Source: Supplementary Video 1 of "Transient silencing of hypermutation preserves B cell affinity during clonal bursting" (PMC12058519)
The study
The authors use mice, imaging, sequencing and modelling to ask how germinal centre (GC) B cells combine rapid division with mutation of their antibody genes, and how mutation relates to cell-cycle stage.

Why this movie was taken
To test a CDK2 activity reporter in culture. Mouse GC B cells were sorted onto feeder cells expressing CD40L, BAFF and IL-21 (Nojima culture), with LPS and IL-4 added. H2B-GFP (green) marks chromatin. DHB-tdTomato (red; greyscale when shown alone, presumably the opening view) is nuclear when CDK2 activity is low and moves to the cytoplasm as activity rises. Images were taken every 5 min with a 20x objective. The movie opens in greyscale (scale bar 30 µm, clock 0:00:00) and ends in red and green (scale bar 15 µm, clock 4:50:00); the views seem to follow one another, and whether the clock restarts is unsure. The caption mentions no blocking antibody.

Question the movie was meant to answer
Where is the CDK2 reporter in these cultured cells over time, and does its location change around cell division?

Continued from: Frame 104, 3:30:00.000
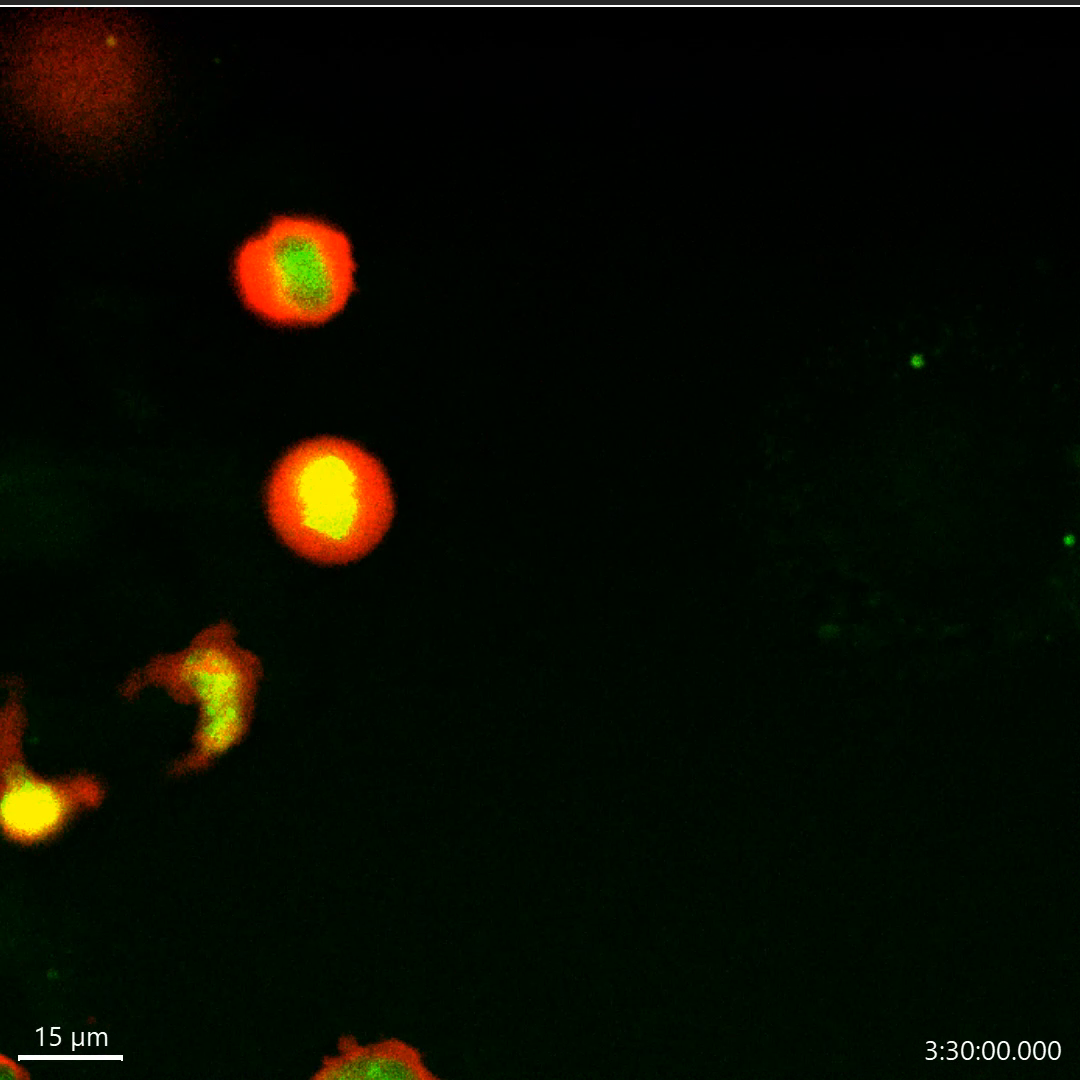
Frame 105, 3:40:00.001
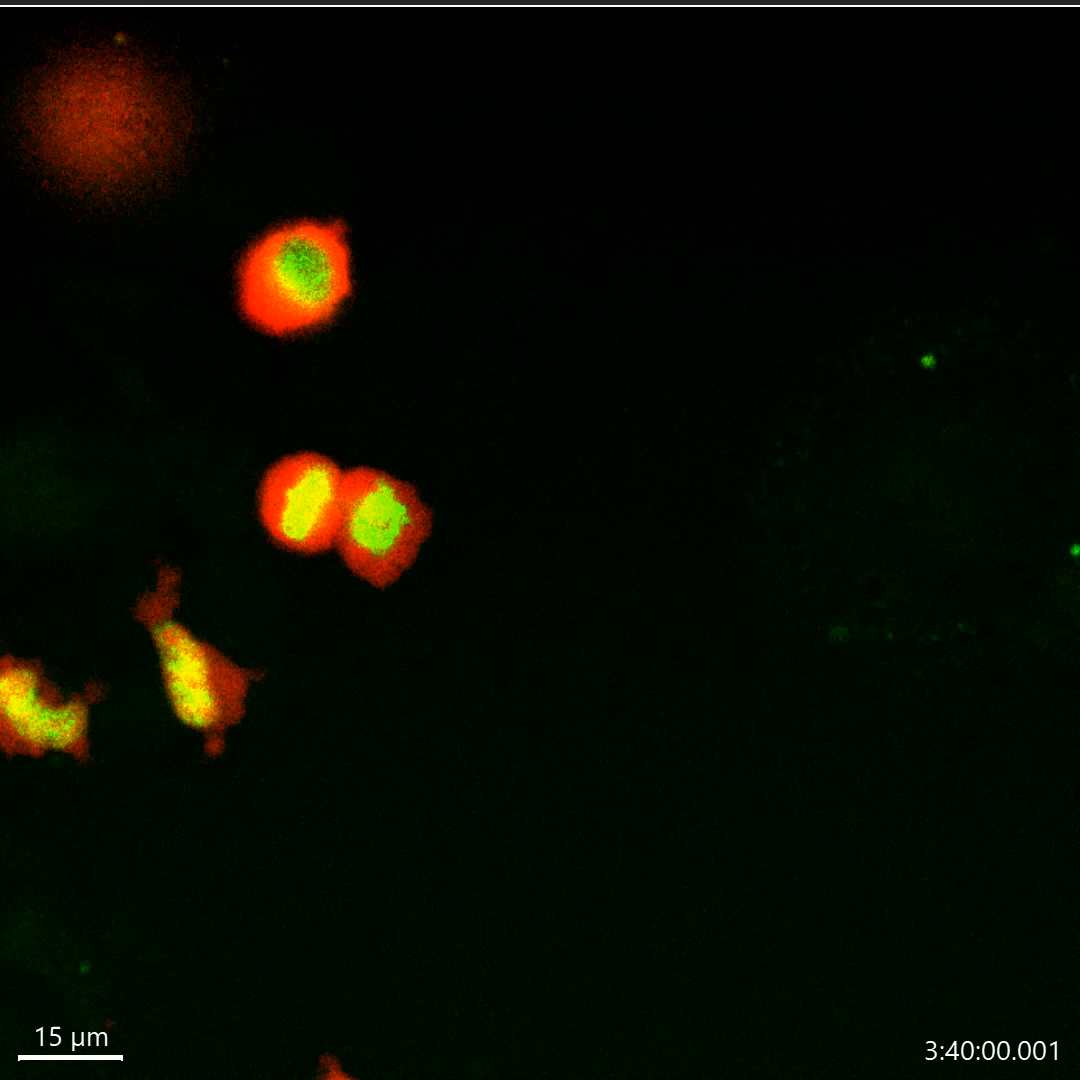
The central B cell has passed through anaphase and is completing cytokinesis, which confirms that the thick block at 3:30 was chromosomes gathered before segregation. Within 10 minutes it becomes two touching cells about 12–15 µm wide, with two chromatin masses about 11 µm apart. APC/C probably triggered cohesin cleavage and cyclin B destruction, letting the spindle separate the chromosomes and an actomyosin ring pinch the cell; none of these is labelled. The chromatin remains compact and ragged, and DHB-tdTomato is not yet enriched over it, especially in the outer daughter. Nuclear envelopes and import are probably not fully restored, so this does not yet report CDK2 activity.

The earlier probable sisters keep the reporter over their crawling, deformed nuclei, consistent with low CDK2 for at least 40 minutes. The edge sister's nucleus goes from round to crescent-shaped, so its shape changes without losing this pattern. The upper cell still excludes reporter from an uncondensed nucleus, consistent with high CDK2 in interphase.

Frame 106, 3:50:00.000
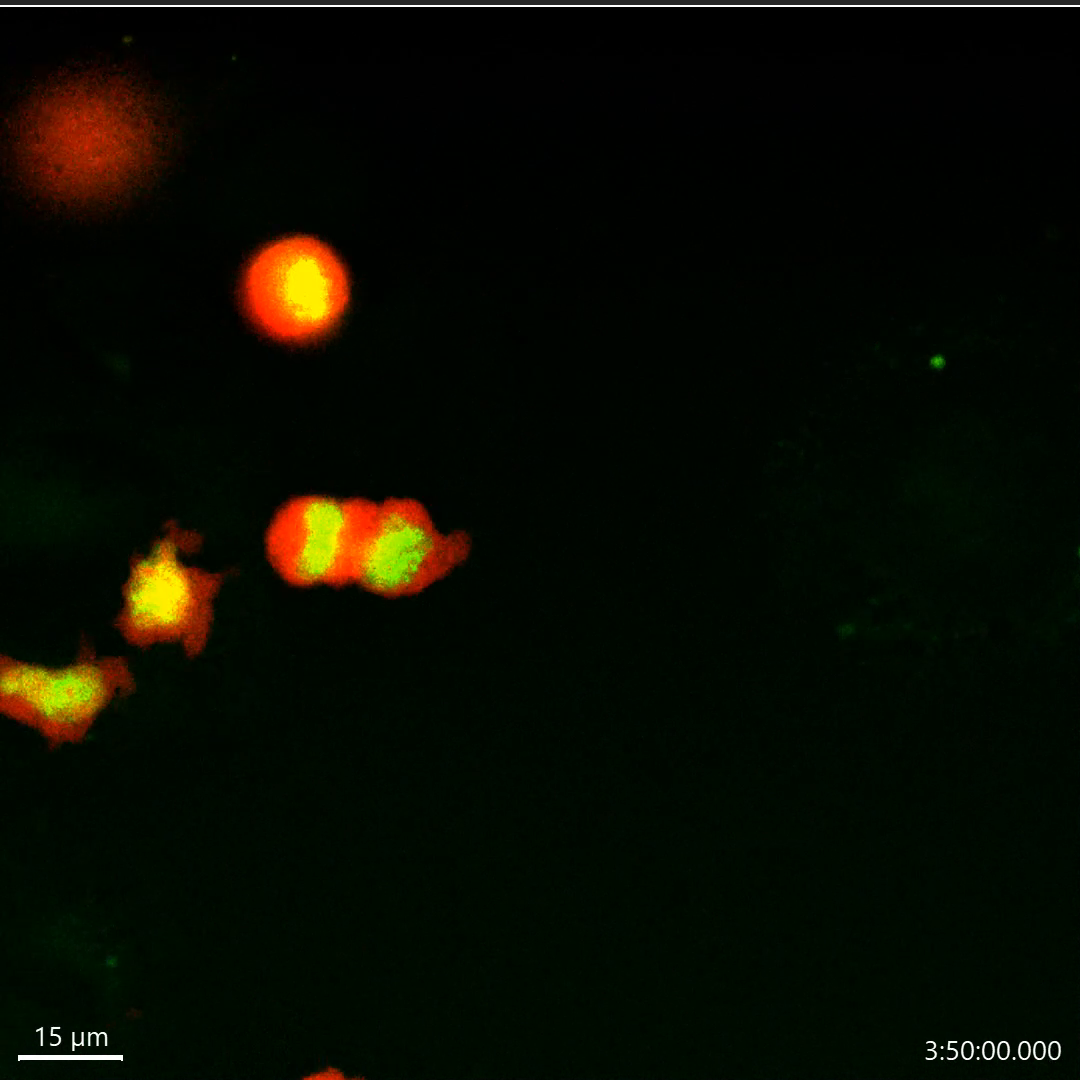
The upper B cell has entered mitosis. Within 10 minutes its round nucleus, which excluded DHB-tdTomato, condenses into a compact chromosome block about 10 by 6 µm, overlapped by reporter, and the cell becomes a smooth 15 µm sphere. Cdk1-driven condensation and envelope breakdown would explain this; the stage is probably prometaphase or metaphase. The cell was therefore probably already in G2, so my reading at 3:00 of intermediate CDK2 activity was likely blur.

The central daughters' deep cleft becomes a shallow notch as they press broadly together, while the outer one extends a protrusion. Two chromatin masses remain about 11 µm apart. This probably reflects relaxing mitotic tension and adhesion, though partial furrow regression is possible. Reporter still is not enriched over either mass, so nuclear import has not visibly restored the low-CDK2 pattern.

One earlier probable sister contracts, its nucleus still rich in reporter, suggesting low CDK2 for at least 50 minutes. The edge sister shows weaker overlap, but this has fluctuated with shape before.

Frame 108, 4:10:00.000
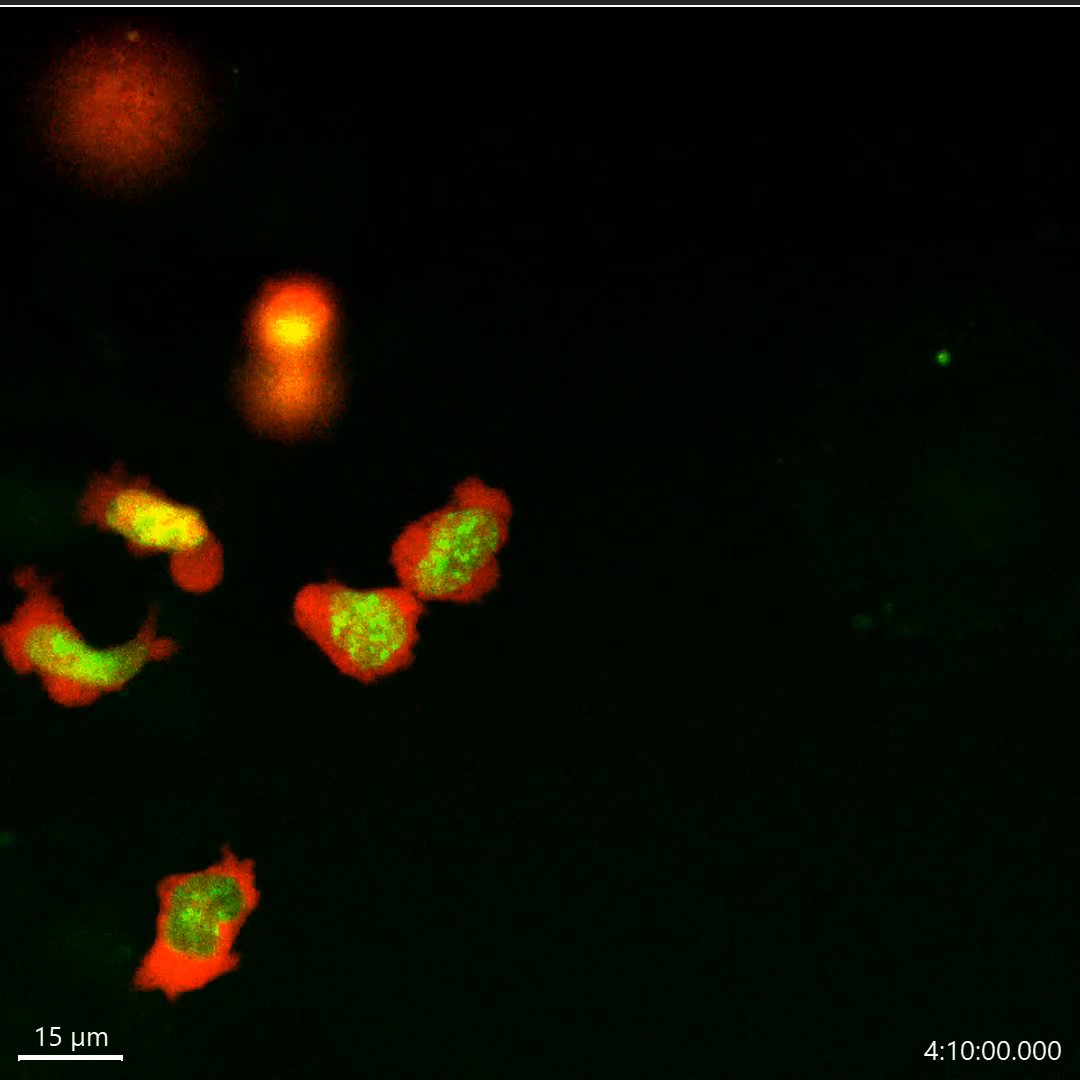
The central daughters have finished separating and rebuilt interphase-like nuclei: by 4:00 they are joined at most by a thin bridge, ruling out the furrow regression I considered, and by 4:10 they crawl with broad, speckled, decondensed chromatin. Reporter is not enriched in either nucleus about 30 minutes after cytokinesis; each holds roughly 70–75% of the level in nearby cytoplasm. They may retain intermediate CDK2 activity from birth, as in some proliferating cells elsewhere (PMC7880687, PMC5608403).

The earlier probable sisters may be diverging: one keeps nuclear reporter at about twice the cytoplasmic level, suggesting low CDK2 for at least 70 minutes, while the edge sister's crescent nucleus has fallen below its cytoplasm, possibly an early CDK2 rise.

The upper cell's chromosome band turns and bends by 4:00, then the cell becomes two lobes spanning 23 µm by 4:10. This is probably cytokinesis along a tilted axis, but only one chromatin mass is resolved.

A cell crawling in excludes reporter from its lobed nucleus, indicating high CDK2. Its advance of at least 25 µm in 10 minutes shows fast interphase migration.

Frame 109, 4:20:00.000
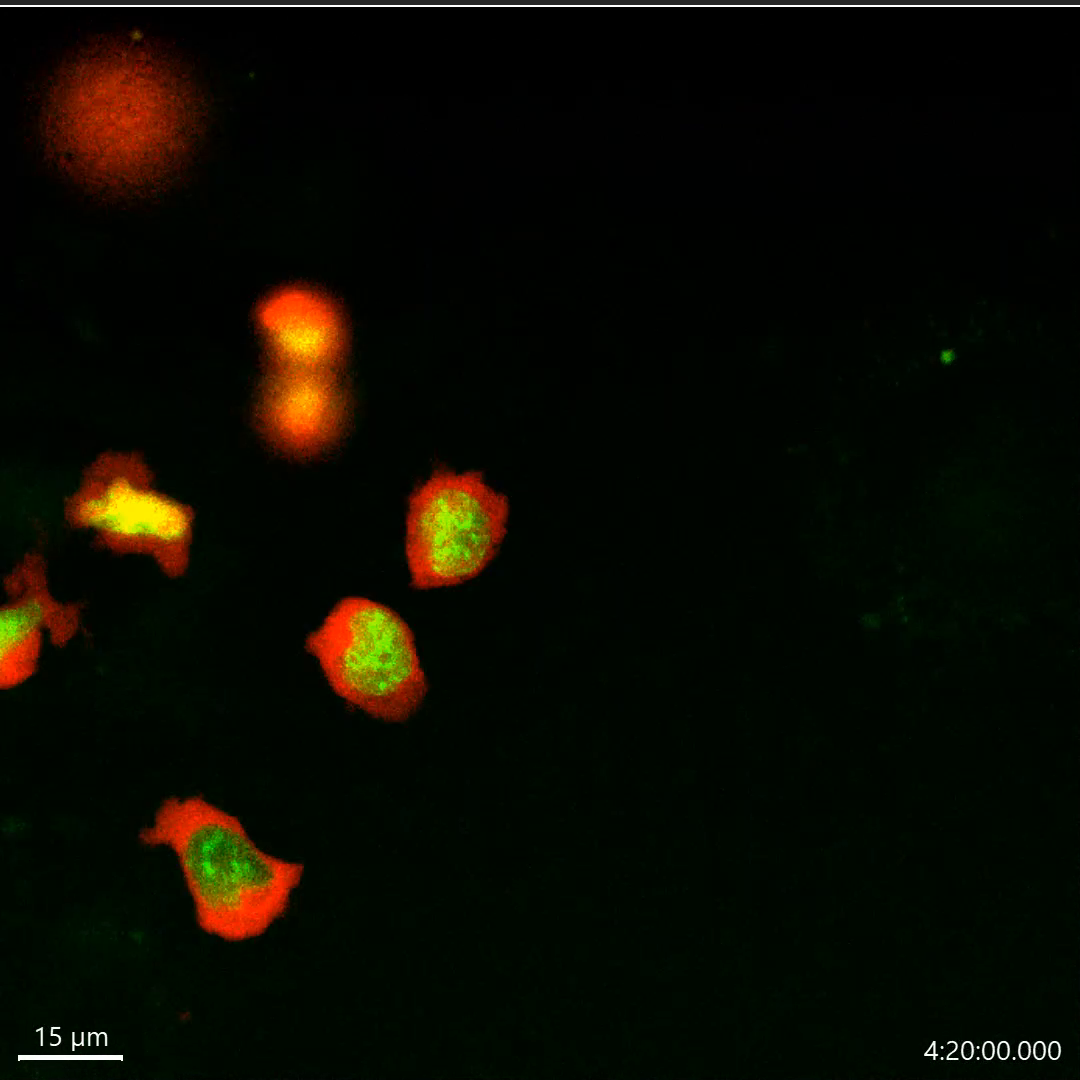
The upper B cell has divided: each of its two lobes now holds its own chromatin mass, about 10 µm apart, which supports cytokinesis along a tilted axis. The lower daughter probably moved toward the focal plane, revealing chromatin that was hidden at 4:10. DHB-tdTomato overlaps both masses, but blur prevents a reading of nuclear import or CDK2 activity.

The central daughters lose their last visible contact and crawl apart, so the thin bridge has probably broken. About 40 minutes after cytokinesis, their oval, speckled nuclei still hold some reporter but less than the cytoplasm, strengthening the case for intermediate CDK2 activity soon after birth. The earlier probable sister instead keeps strong nuclear reporter after at least 80 minutes, so newborns may differ in how soon they recommit.

Its partner is crawling out of view, leaving the possible divergence untestable. The cell crawling in excludes reporter more clearly, consistent with sustained high CDK2 activity, although sharper focus could contribute.

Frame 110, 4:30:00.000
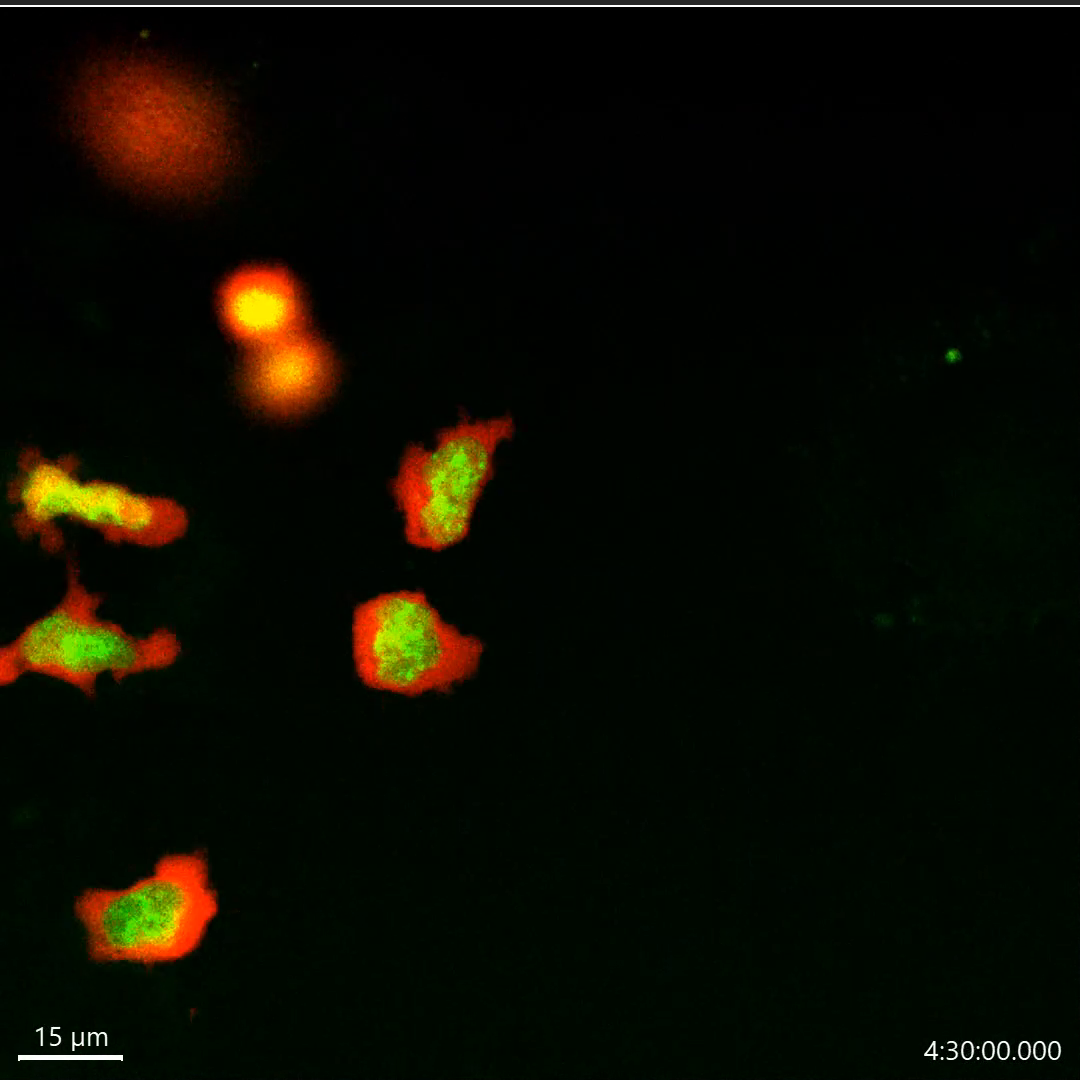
The probable sisters now look genuinely different in CDK2 state. The edge sister crawls back into view, and its uncondensed nucleus holds about 70% of the DHB-tdTomato level in nearby cytoplasm, as expected if CDK2 activity is rising at least 90 minutes after birth. Its partner keeps about twice the cytoplasmic level over a nucleus stretched to about 20 µm and pinched in the middle, though this is weaker than at 4:20. It may be starting the same export later, or simply be thinner as it crawls.

The upper cell's daughters have become two distinct, touching spheres about 12 µm wide. In the sharper one, both markers concentrate in a compact centre, consistent with nuclear re-import and low CDK2 about 20 minutes after cytokinesis, although saturation limits this. The resemblance to the pair at 3:00 further supports that pair being newborns.

The central daughters crawl farther apart. After about 50 minutes their nuclei hold only about half to 60% of the cytoplasmic level, less than at 4:10, so CDK2 is probably already climbing from its intermediate start. The lower crawler still excludes reporter while advancing roughly 13 µm.

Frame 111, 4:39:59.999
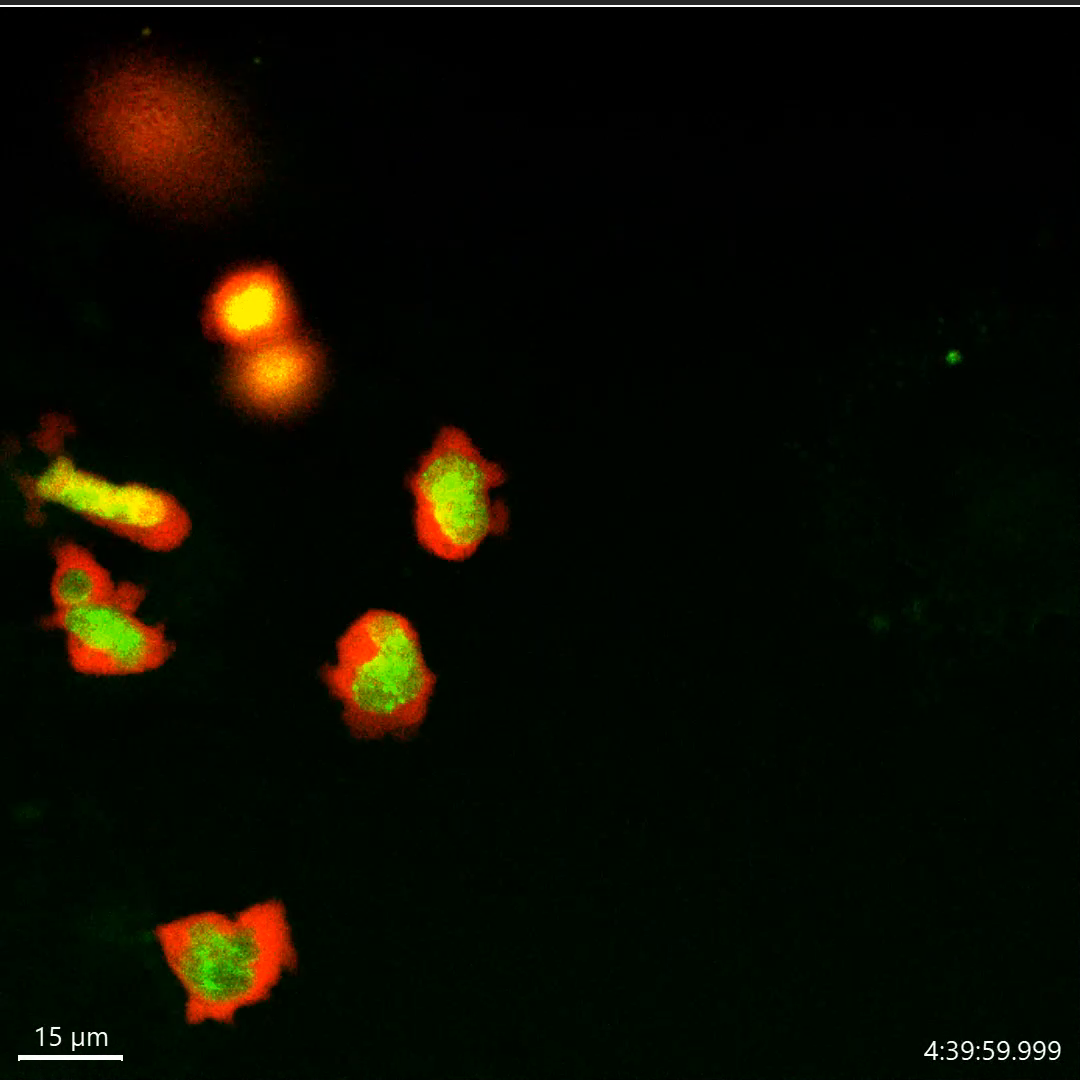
The edge sister now gives stronger evidence of rising CDK2 activity, because two separate parts of its chromatin are poor in DHB-tdTomato and its nucleus has fallen to about 40% of the cytoplasmic level. As it contracts its long processes, a round chromatin body about 6 µm wide appears in a side protrusion next to the main oval nucleus. At 4:30 its nucleus had a dimmer end, so this is probably a soft nuclear lobe pushed into the protrusion. A micronucleus is possible, since no connecting bridge is resolved.

Its partner still holds at least as much reporter in its stretched nucleus as in its cytoplasm at least 100 minutes after birth, so the sisters remain different. That excess has shrunk from about three-fold at 4:20 to little above equal, so slow export may be beginning here too, although crawling thins and stretches the cell.

The central daughters' reporter is leaving at unequal rates about an hour after cytokinesis: the lower one's nucleus, folding around a cytoplasm-filled indentation, holds about 40% of the cytoplasmic level, the upper one's about 70%. The newest daughters stay compact and touching after about 30 minutes, both markers still concentrated centrally, consistent with low CDK2. The lower crawler advances about 12 µm, its reporter still excluded.

